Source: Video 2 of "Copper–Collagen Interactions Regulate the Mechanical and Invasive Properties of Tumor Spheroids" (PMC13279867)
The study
The authors grow human glioblastoma cells (U251-MG) as 3D spheroids inside a 6 mg/mL type I collagen hydrogel in a PDMS microfluidic chip. They add copper(II) chloride to the medium in the side channels, at different doses and from different days, and study spheroid growth, shape and invasive behaviour.

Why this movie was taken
It belongs to a set of live recordings comparing the protrusions of untreated and copper-treated spheroids. The text cites Videos 2 and 3 for copper-treated spheroids; this one is probably 0.01 or 0.025 mg/mL copper given from day 0, but the exact dose is not stated. It is a single brightfield view at 40X, with no fluorescent marker, at 37°C and 5% CO2, after 9 days of treatment. The methods give one image every 20 min for 12 h, which fits the 37 frames (a figure legend gives 2 min between its stills). No clock is printed. Scale bar 20 µm. Other out-of-focus objects lie at the left.

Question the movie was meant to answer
How does the spheroid edge behave over time under copper, and do protrusions form, how long are they and how long do they last?

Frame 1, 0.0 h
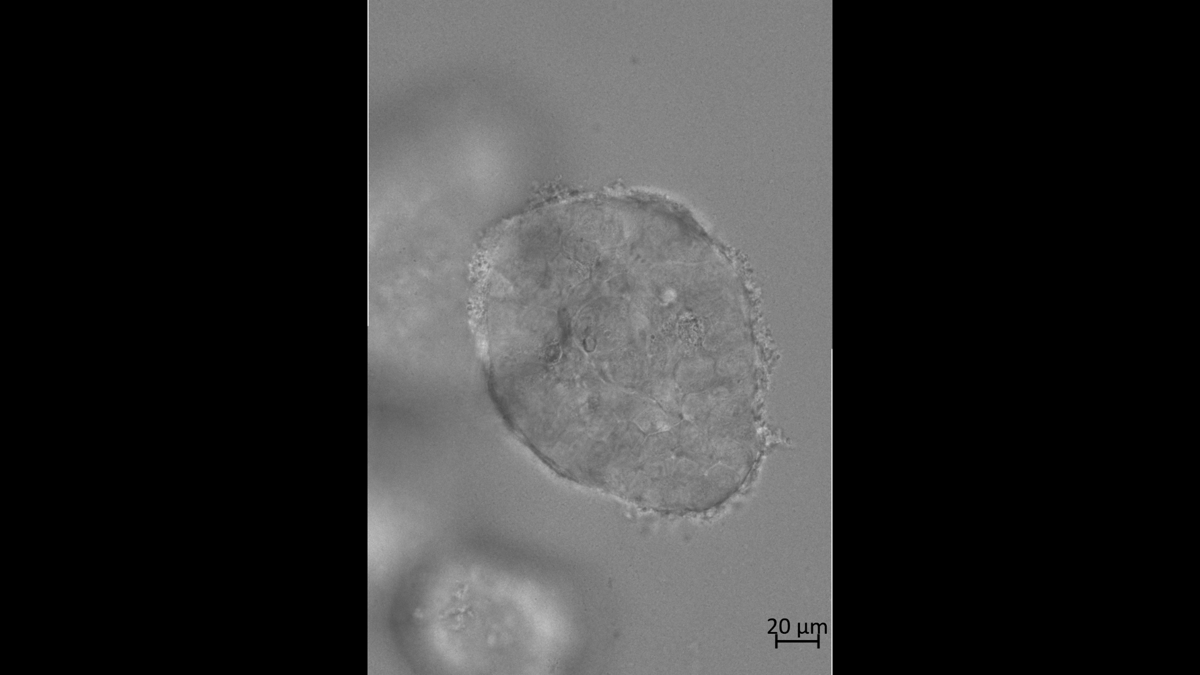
The U251-MG glioblastoma cells have built a compact spheroid, about 130 by 160 µm across its body, inside a collagen I gel. In such aggregates, cell-cell adhesion and cortical actomyosin tension keep the mass rounded, while rim cells can extend actin-driven protrusions, grip collagen through integrins and pull, the first step toward invasion. Copper can push either way: in other work it supports respiration, MEK signalling and lysyl oxidase crosslinking of collagen, but excess causes oxidative stress and protein toxicity [PMC13541888]. The movie asks which behaviour the rim shows after nine days of exposure.

At this point the spheroid is cohesive. Its surface is a continuous, smoothly curved boundary, and the faint polygonal outlines inside are probably closely packed cells meeting at their borders. A few round, sharply outlined bodies within could be vacuoles or dying cells; brightfield cannot decide. No long protrusion or escaping cell is visible in this focal plane. Instead, patches of fine granular material cover parts of the rim, with a small tuft reaching roughly 12 µm outward on one flank, while other stretches are nearly bare. These patches may be blebs, short ruffles, or shed fragments of dead cells. Whether they extend and retract will help separate live membrane activity from passive debris.

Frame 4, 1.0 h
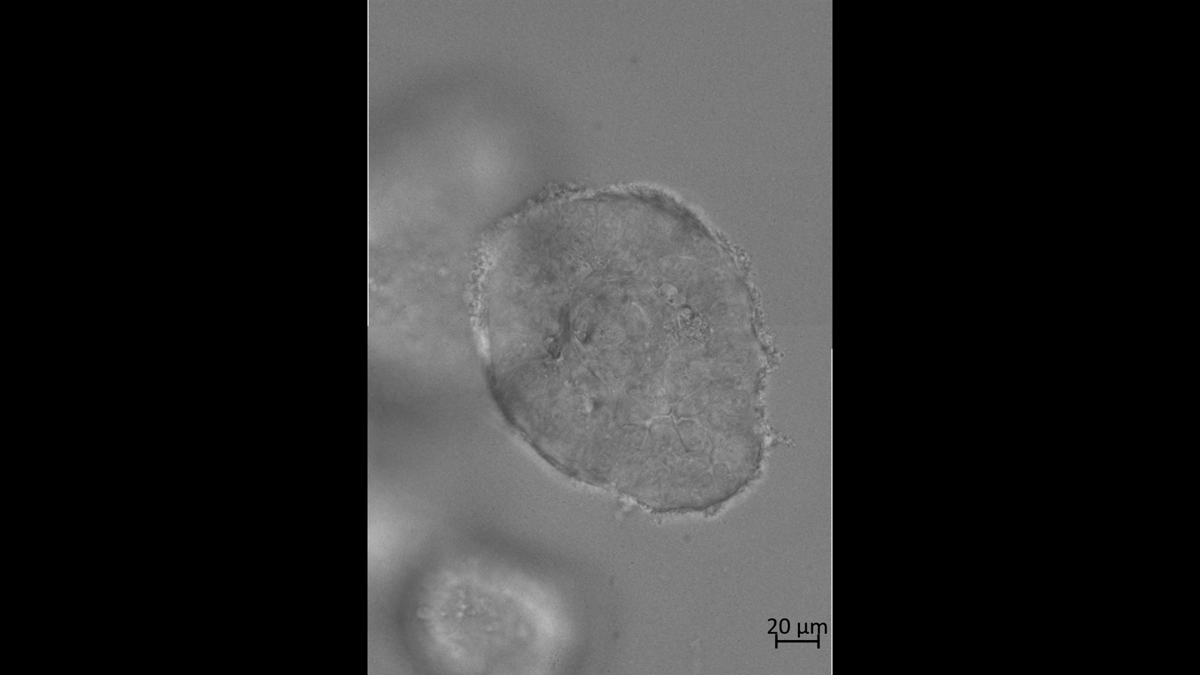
The spheroid keeps its outer form while the pattern of cells inside changes, so cohesion at the surface coexists with what may be a mobile interior. The borders between packed cells change from one 20-minute frame to the next: toward the lower end, an angular outline gives way to a branched junction where several cells seem to meet. Actomyosin pulling on cell-cell contacts is a probable driver, but a small focus shift bringing other cell layers into view would look the same. The interior granular cluster stays in place, which fits a vacuole-rich or dying cell, or trapped debris.

The rim cells do not launch a long protrusion. The flank tuft lengthens to about 15 µm at 0.3 h and stands at 13-14 µm at 1.0 h, its base looking narrower, so it fluctuates without lasting extension. Along the lower margin, the surface develops a shallow indentation beside a fuller lobe, and the fringe thins in places. This is probably local cortical contraction or cells shifting beneath the edge. The fringe remodels in places, but live ruffling and loosened debris remain hard to separate.

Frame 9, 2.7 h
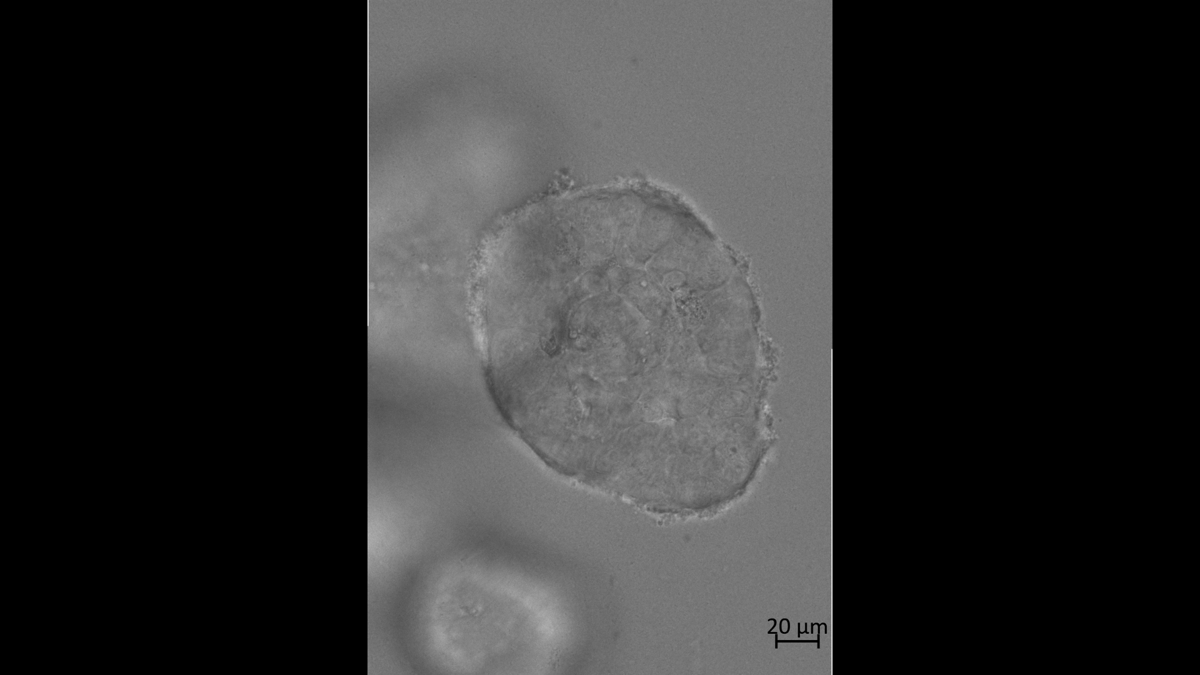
The rim cells are turning over short surface projections without invading the gel. The flank tuft, still about 13-14 µm long at 1.0 h, shortens over the next frames and by about 2.0 h has merged into the granular fringe. On the opposite upper shoulder, a granular patch present from the start humps up at 1.7 h, flattens, and at 2.3 h sends out a slender spike reaching about 17 µm beyond the body surface. By 2.7 h the spike has drawn back into a clumped knob about 13 µm high. Growth and withdrawal within 20-minute steps, at two separate sites, favour live, actin-driven membrane activity or blebbing over wholly passive debris, although the knob's clumped texture could also be cell fragments being pushed out.

Inside, the branched junction loses its arms after 1.7 h and shrinks to a short streak, while new cell outlines sharpen in the upper half. The cells may still be exchanging neighbours, though focus drift could contribute. The lower-margin indentation has largely smoothed out, suggesting a reversible local deformation. The spheroid's size and cohesion hold.

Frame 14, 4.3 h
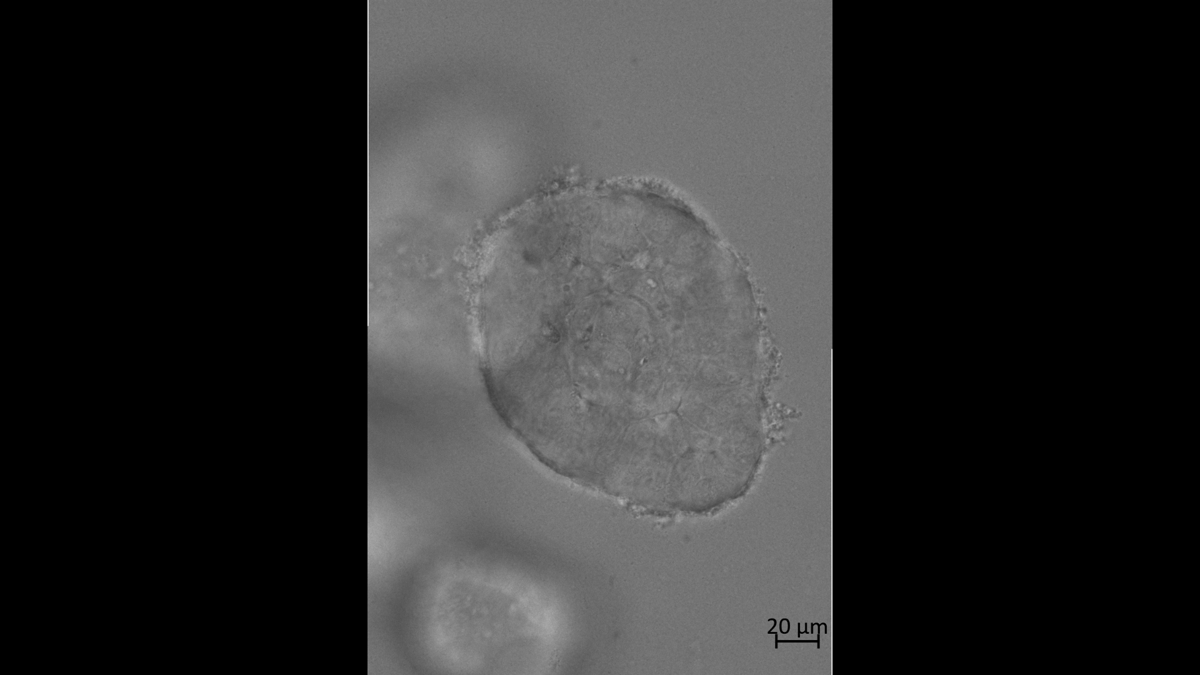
The rim cells are building short protrusions again on the stretch of flank where the first tuft merged into the fringe, still without invading. By 3.3 h the low fringe at that earlier site projects again by about 11 µm, and over the next hour the activity spreads some 13 µm along the rim into a ragged, branching tuft reaching about 17 µm into the collagen. Reuse of one stretch suggests that its rim cells, or the collagen beside them, favour protrusion. Growth over successive frames suggests active membrane extension, probably actin-driven ruffling or blebbing, but the beaded texture still allows for extruded fragments. The shoulder knob meanwhile spreads into a broader, looser patch, and the fringe on the adjoining side thickens outward. The lower side rim stays nearly bare, so this activity is local.

Inside, the granular cluster fades between 3.0 and 3.7 h; its cell probably moved out of the focal plane or broke up. A compact dark body about 8 µm across appears near the upper shoulder by 3.7-4.0 h, perhaps a condensed dying cell or a refractile vacuole out of focus. Near the lower end, a branched junction reappears by 4.3 h, consistent with neighbour exchange or shifting focus. The spheroid stays cohesive.

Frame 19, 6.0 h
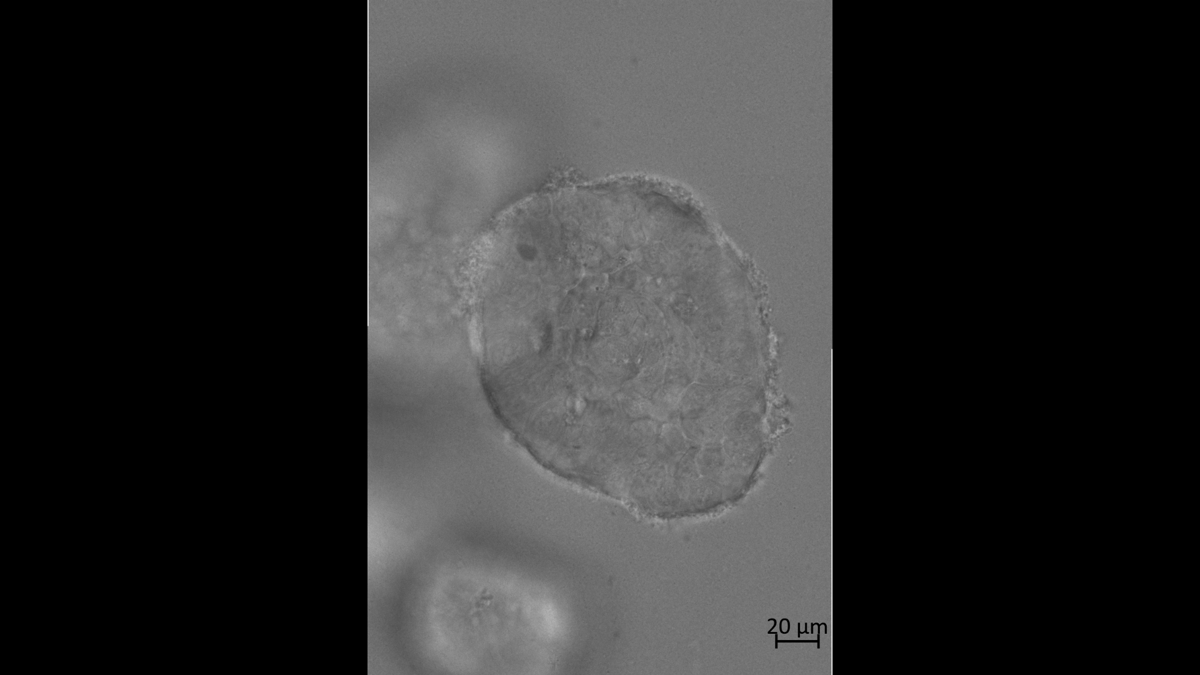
The rim cells are withdrawing or compacting their longest protrusion while making smaller ones elsewhere, so surface activity continues without invasion. The branching flank tuft, about 17 µm long at 4.3 h, draws in over the following frames to a denser clump of about 12 µm. A speck appears just beyond it at 5.0 h and stays lodged in the collagen to 6.0 h, so the tuft probably lost a fragment as it shortened. From the lower margin, a blurred thin spike appears around 5.0 h, reaches about 10 µm beyond the fringe and has dwindled to a faint stub by 6.0 h. This slender, short-lived form fits a filopodium-like or retraction fibre better than loose debris.

The spheroid outline gains a shallow dip on the upper flank, and the lower-margin indentation returns, probably through local cortical tension or shifting rim cells. Inside, cell borders sharpen into a new chain in the upper half, a dark focus stretches into a streak, and the compact dark body near the shoulder persists. A granular round body emerges where the earlier granular cluster faded, so the same cell may have left the focal plane and returned rather than broken up.

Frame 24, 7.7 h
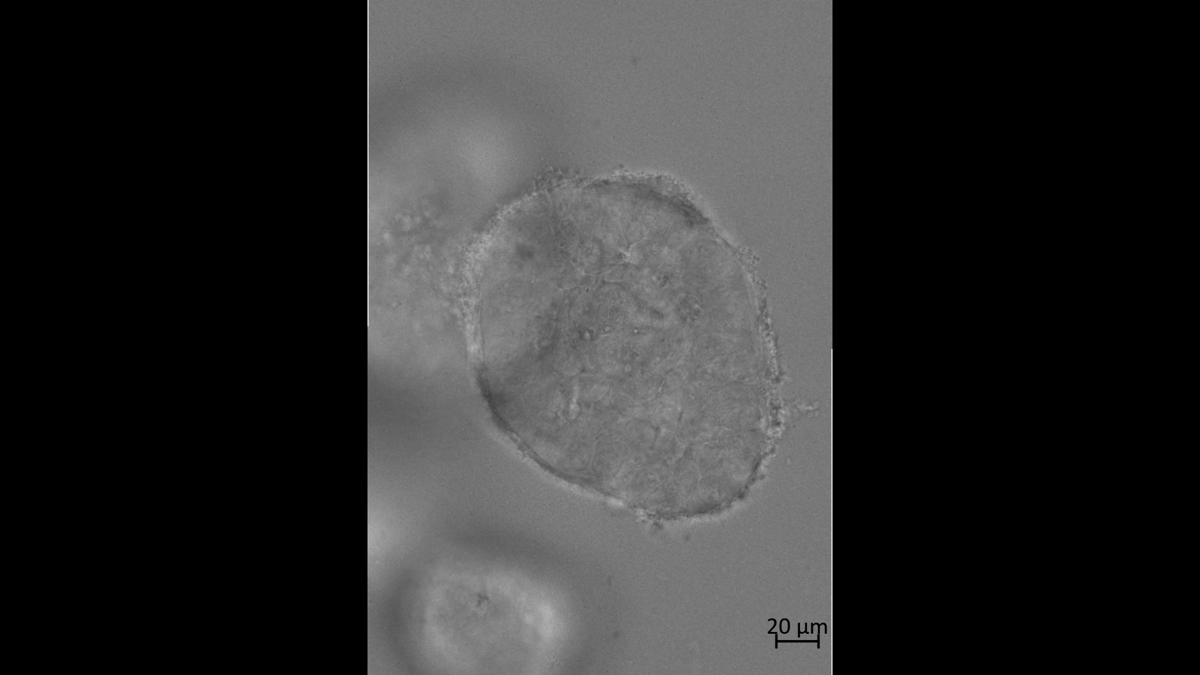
The rim cells have made a more slender protrusion, the clearest reach into the collagen so far. It emerges beside the old flank tuft, which stays compacted: nothing comparable projects there at 7.0 h, about 12 µm stands out as a blurred streak at 7.3 h, and by 7.7 h a thin stalk with a clumped, beaded end reaches about 16 µm in better focus. This fits actin-driven extension of at least 0.6 µm per minute, with adhesion to collagen possibly steadying it, although a strand swinging into the focal plane, or a string of blebs or fragments, could look similar. No cell body follows it, so this is probing rather than invasion.

The spheroid's outline in this plane has been growing since about 3 h: its upper edge now lies about 6 µm farther out, the lower edges 2-3 µm, and its sectional area is up about 10%. Growth, swelling, flattening or a focal plane nearer the widest section could each explain this. On the lower margin, a small granular tuft gathers by 7.3 h and persists, while the upper-flank dip fills out. Inside, a branched junction sharpens into a star in the upper half, and the compact dark body near the shoulder fades from about 7.0 h. The spheroid stays cohesive.

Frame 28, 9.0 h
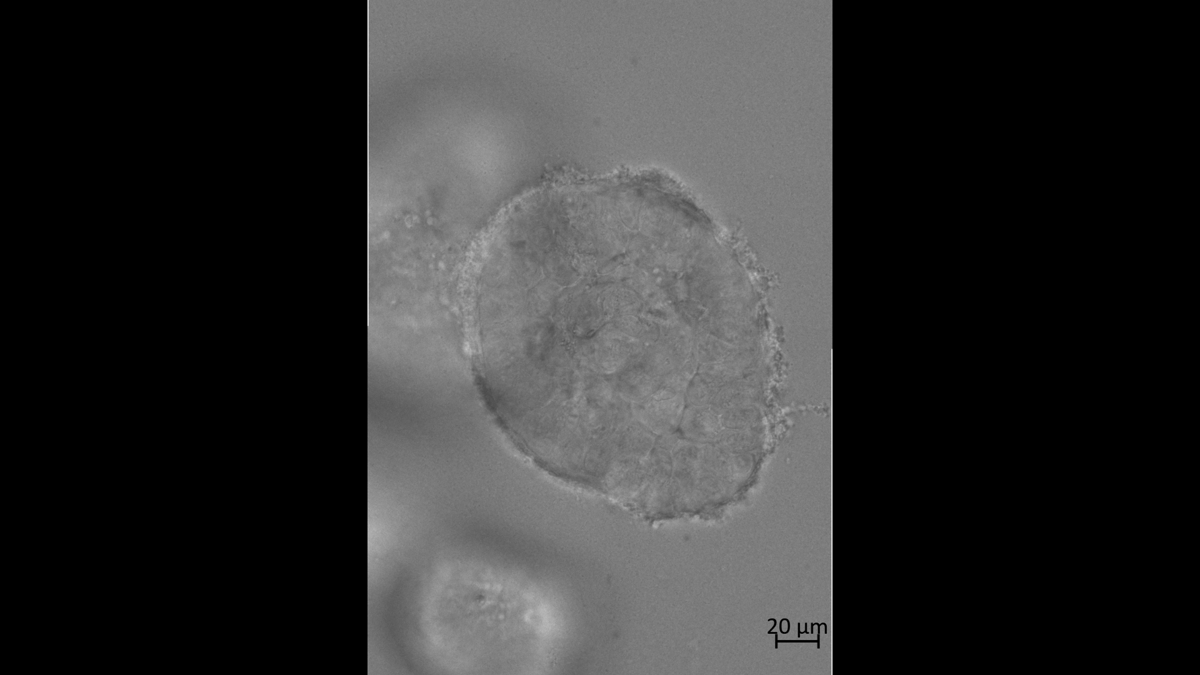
The rim cells have kept their slender protrusion and lengthened it, making it the longest and among the more persistent seen so far. It stays near 16 µm until about 8.3 h, reaches about 20 µm by 8.7 h and holds there at 9.0 h as a thin, beaded strand still joined to the rim. This pause and renewed extension, without detachment, favours a living process, probably actin-driven and perhaps anchored to collagen, although beading along a retraction fibre remains possible. No cell body enters it. Its tip nears the image edge, so its length may be a minimum.

The fringe on the upper part of the same flank thickens into a ragged band up to about 10 µm deep, while the lower-margin tuft flattens.

Inside, the star-shaped junction disperses by 8.3 h, and cell borders join into a long line meeting a dark junction lower down. Beside that line a round body of about 5 µm, possibly a vacuole, a bleb or a small gap between cells, appears at 8.3 h and sharpens by 8.7 h, with a narrow tail along a cell border. At 9.0 h only a faint, wrinkled outline remains there, as if it had partly collapsed or left focus. Neighbour exchange and focus drift both remain possible.

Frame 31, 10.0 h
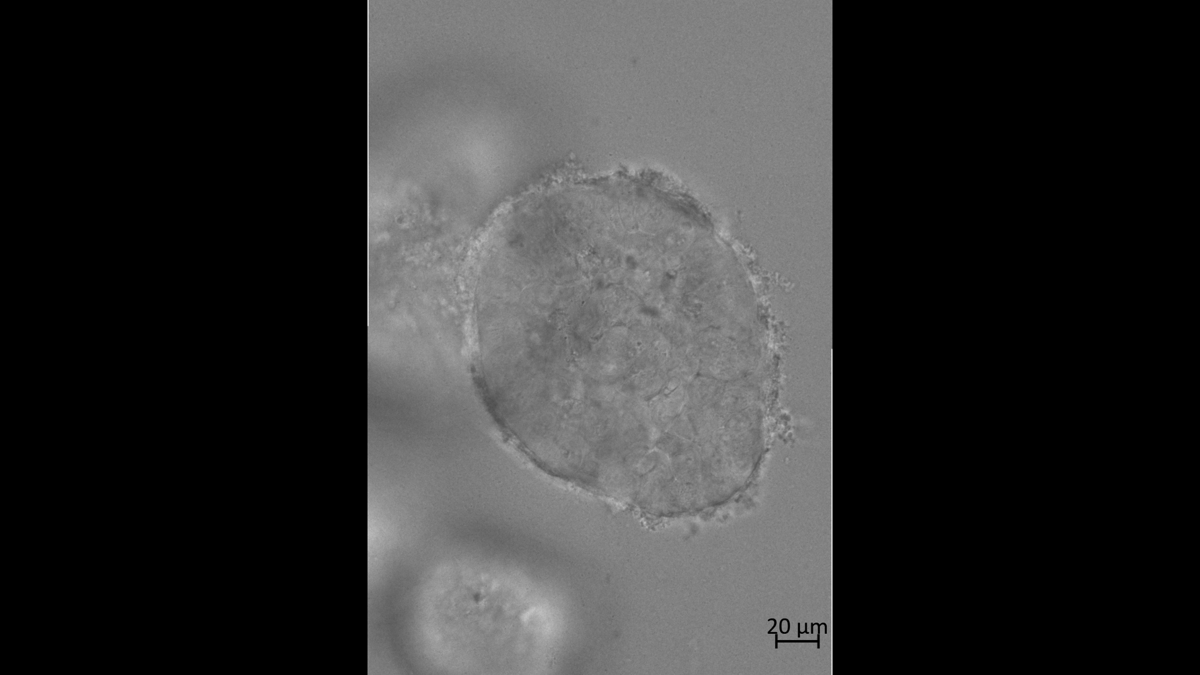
The rim cells have given up their longest protrusion, so even this probe did not become a route for invasion. The strand, about 20 µm long at 9.0 h, loses roughly 8 µm within 20 minutes and by 9.7 h is a clump at its base with only a faint, blurred streak beyond. It lasted about two hours, and its loss was about as quick as its first appearance. This fits failed adhesion to collagen followed by actomyosin-driven retraction, but the blurred streak leaves breakage, or bending out of focus, possible.

Farther up the same flank, the ragged fringe gradually extends a beaded branch to about 15 µm. Above it, a thin stalk with a dark tip stands about 10 µm off the upper shoulder from 9.3 h. Along the lower margin the fringe thickens from a thin line into a granular band, and a small dark clump stands off it at 10.0 h. The activity has shifted and spread rather than stopped.

Inside, the long line of borders and its dark junction break up, while a branched junction forms lower down by 9.7 h and arches over a rounded outline by 10.0 h. Where the round body was seen at 8.7 h, a pear-shaped body reopens at 9.3 h and narrows to a slit, so one vacuole or intercellular gap probably changes shape in place.

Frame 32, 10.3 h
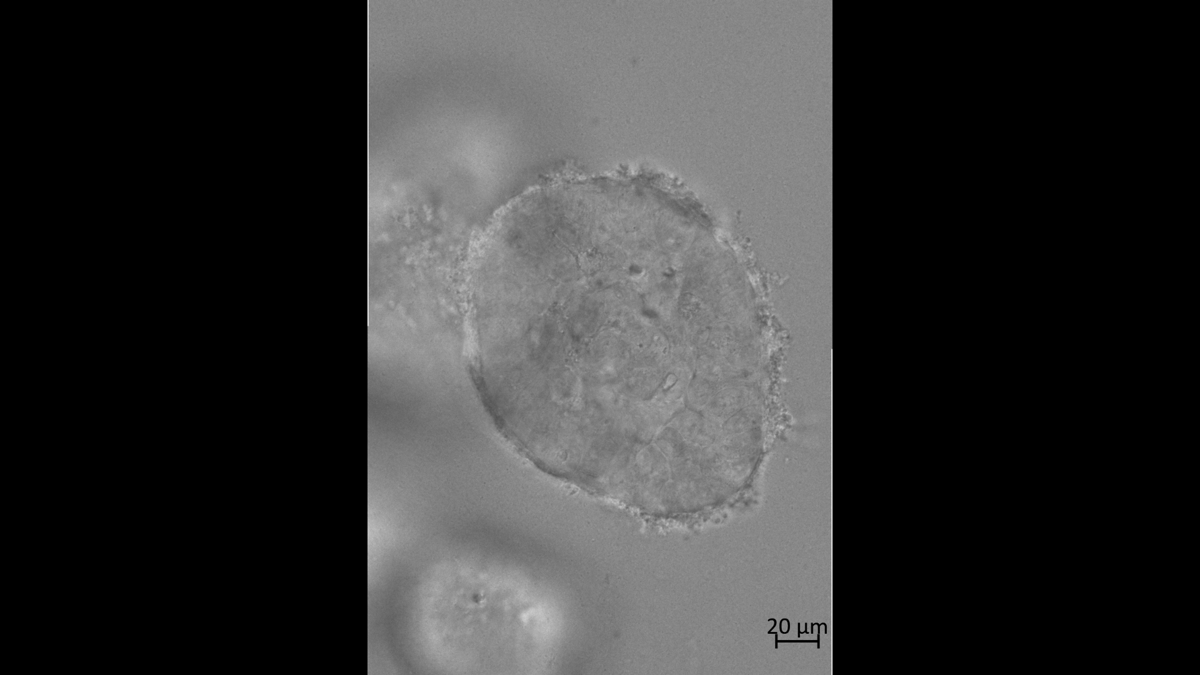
The tumour cells inside the spheroid are the most changed over these 20 minutes, while the rim mostly compacts its projections. In the lower half, the short arch of 10.0 h is replaced by a branching line of cell borders that runs up through a three-way junction and outlines several rounded cells. The slit-like body beside it opens into a teardrop about 5 µm wide, which could be a swelling vacuole or a gap between cells being pulled apart by actomyosin tension. However, borders and small bodies also sharpen in the upper half and near the lower margin, so a focus shift probably explains part of this, and neighbour exchange cannot be read from this step alone.

At the rim, the upper beaded branch shortens slightly from about 15 µm, and the collapsed strand's base tightens without regrowing. One lower clump now lies against the fringe, which weakens the idea that it had been shed. No cell leaves the spheroid.

